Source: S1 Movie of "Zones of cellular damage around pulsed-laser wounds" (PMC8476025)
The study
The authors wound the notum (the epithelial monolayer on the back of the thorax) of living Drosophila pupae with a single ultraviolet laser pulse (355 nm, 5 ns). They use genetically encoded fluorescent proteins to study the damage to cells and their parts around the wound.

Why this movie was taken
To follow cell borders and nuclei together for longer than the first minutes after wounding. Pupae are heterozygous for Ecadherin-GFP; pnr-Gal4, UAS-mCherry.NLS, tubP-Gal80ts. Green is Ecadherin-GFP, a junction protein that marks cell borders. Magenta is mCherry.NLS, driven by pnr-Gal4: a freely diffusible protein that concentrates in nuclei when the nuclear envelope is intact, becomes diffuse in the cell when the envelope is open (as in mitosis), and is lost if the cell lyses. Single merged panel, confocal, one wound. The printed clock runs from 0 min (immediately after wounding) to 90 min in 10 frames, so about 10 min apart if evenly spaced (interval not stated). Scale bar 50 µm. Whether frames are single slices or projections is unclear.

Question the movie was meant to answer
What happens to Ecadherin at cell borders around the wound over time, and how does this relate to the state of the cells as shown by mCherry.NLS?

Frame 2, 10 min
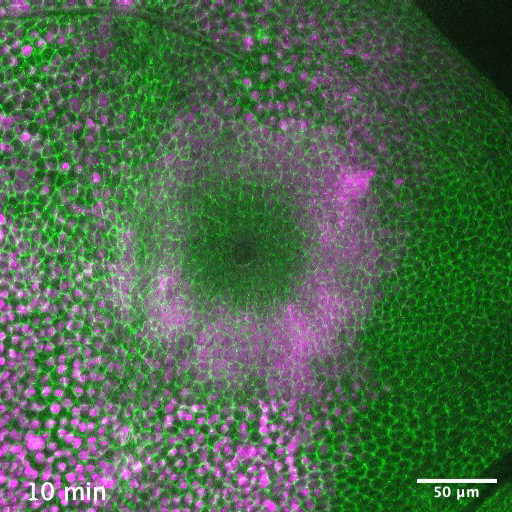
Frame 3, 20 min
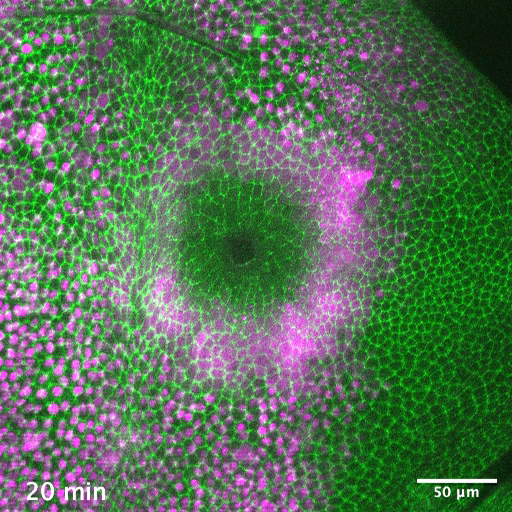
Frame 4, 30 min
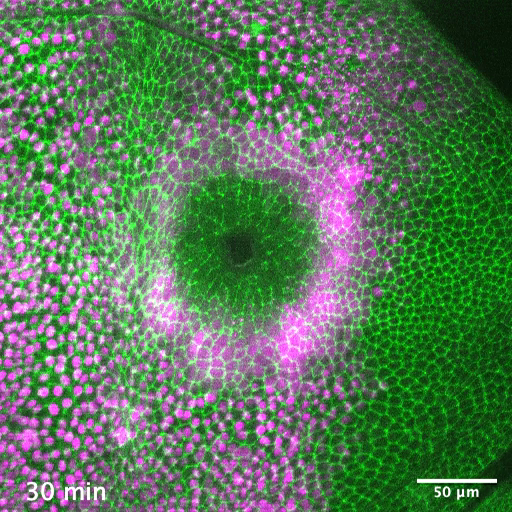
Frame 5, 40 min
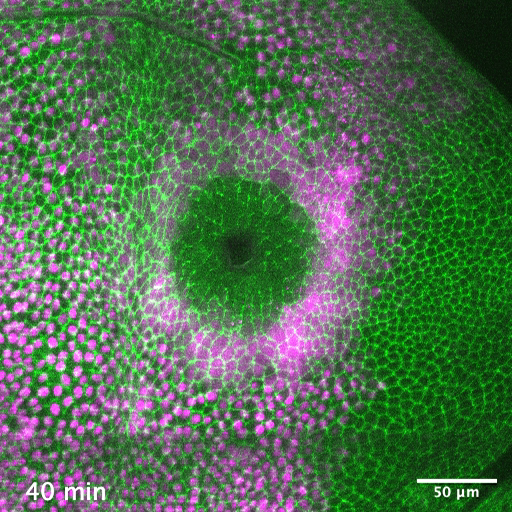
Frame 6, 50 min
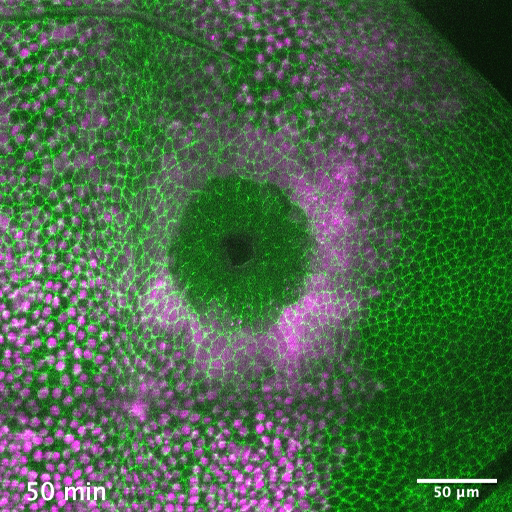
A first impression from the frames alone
Dead cells' Ecadherin persists as mostly radial strands for more than an hour after lysis. Seen: the polygonal network becomes specks and strands that mostly point toward the centre from 10–20 min. Along the lower margin they form a comb of nearly parallel strands, clear at 70 min and joined to living borders. The borders had no such bias at 0 min. Inference: junctions anchored to living cells may be pulled straight by tension, or circumferential borders may fail first. A third option is that some strands are membrane tethers or retraction fibres from living margin cells rather than dead-cell remnants. Ecadherin without a living cytoplasm is expected to be cleared, so the slow decay is also of interest.

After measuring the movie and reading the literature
Junction traces of dead cells become partly radial
Around one laser wound in a fly pupa, cells that have lost their contents keep fading traces of their junctions for more than an hour, and in the outer part of the dead zone the traces pointing at the wound centre appear to outlast those running around it.

This rests on one wound, with no second movie and no frames inside the first ten minutes, when much of the change happens. What follows should be read with that limit.

When cells around the wound burst, their Ecadherin stays behind. The source paper reports this: junctions outlast lysis, start breaking down around 30 min and are gone by 90 min. The question here was whether the remnants are oriented, and why.

They become modestly radial. Order at 22-31 µm rose from 0.02 at 0 min to 0.18-0.19 at 20-30 min, and at 31-39 µm from -0.02 to 0.16-0.17 at 30-60 min, when 22 of 24 sectors were radial. Living tissue and six decoy centres stayed near zero. The bias is gone from the inner ring at 90 min, and is almost absent in the right sector of the outer ring. The pattern holds its position from 20-30 to 90 min.

The comb along the lower margin is not new: borders there were already radial at 0 min (0.22, against 0.27 at 30 min). Bias arose in the rest of the ring, from -0.07 to 0.15.

Selective loss of tangential borders fits best. In the outer lysed ring, from 20 to 70 min, 24 of 40 radial pieces but 10 of 37 tangential pieces kept more than a quarter of their contrast (retention difference CI 0.12-0.48), and the difference holds outside the comb (19 of 31 vs 9 of 29). No decoy run shown favoured radial pieces. But the same test includes zero when started at 30 min or run to 90 min, when only short pieces are compared (11 of 21 vs 8 of 28), and in the inner zone (20 of 31 vs 9 of 18); living tissue shows a smaller effect the same way. Stretch alone would have to be 30-40%, while a few per cent was measured. Tethers are not excluded at the outer tips.

The nearest known result is from the same tissue: in wound-induced fusion 196 tangential and 39 radial borders were lost in four wounds. Those cells survive. Here the inner comb has lost mCherry, and the authors mark these cells as dead, though the outer edge overlaps the fusion range and keeps weak mCherry.

Seen: persistence, a modest radial shift and unequal retention in one ring of one wound. Untested: cause, tension and identity of each strand. The source describes loss as even and does not mention orientation in the passages read, though its S2 Fig shows the strands. I score it as a new case of a known kind.

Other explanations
1. Stretching or pulling straight by living neighbours, about 20%. FOR: features move outward, median 0.9 px at r 38 and 2.4 px at r 75 from 0 to 20 min; 0 to 0.9 px between r 38 and 62 from 30 to 50 min, i.e. a few per cent radial strain each. AGAINST: an 8% warp of frame 1 gives only 0.09 (inner, 0.06 unwarped) and 0.035 (outer) where 0.16-0.17 was measured; 30-40% would be needed. The 0-10 min motion is poorly measured and tension was not measured, so a contribution remains.

2. Fusion of living or half-lysed margin cells with loss of tangential borders, as in PMC13597085, about 12%. FOR: same orientation, same first hour; their 30-50 µm overlaps the outer comb; mCherry at the comb base is low but above floor. AGAINST: the inner comb has lost mCherry, and these cells carry the authors' asterisks as having died.

3. Tethers or retraction fibres from living cells, about 8%. FOR: some strands join living borders. AGAINST: strands stand where polygon borders stood at 20-30 min. Outermost tips not excluded.

4. Cuticle, matrix, focus or scan artefact, about 5%. AGAINST: decoys and living ring unbiased in the same frames. FOR: fine red structure shares the bias and correlates 0.34-0.46 with green, so bleed-through or autofluorescence may contribute; focus in one optical slice cannot be excluded.

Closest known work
Nearest: PMC13597085 (opened by passages). Same tissue, laser wounds and first hour; 196 of 235 border breakdowns in four wounds were tangential and 39 radial, and Ecad-GFP goes with p120ctn. Different: surviving, fusing cells; cells damaged by the wound are described as to be dismantled, and no orientation of their junctions was found in the passages read. Left as new: a similar bias in remnants of lysed cells, in one wound.

PMC8476025 (source, opened): persistence after lysis and later loss reported; orientation not found.

PMC6826034 (listing only, not opened): beta-catenin falls at lateral borders of living wound-edge cells in larvae.

Seven title-and-abstract searches found no paper on oriented junction remnants of lysed cells.

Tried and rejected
- Axis or compression bias: decoys and living ring show none.
- Uniform fading plus noise: creates no bias.
- Stretch as sole cause: measured strain too small.
- First retention test (maximum within 2 px): 73-98% of lines 'survived' even where Ecadherin visibly fades, and most CIs included zero; no power, replaced.
- Pixel-level retention counts neighbouring pixels as separate, so it was repeated on connected pieces, which widened some CIs to include zero.
- Length-matched pieces: same direction, CI includes zero.
- Tracing strands to 0 min: failed (correlation 0.19).
- 'No bias at 0 min': false for the lower margin.

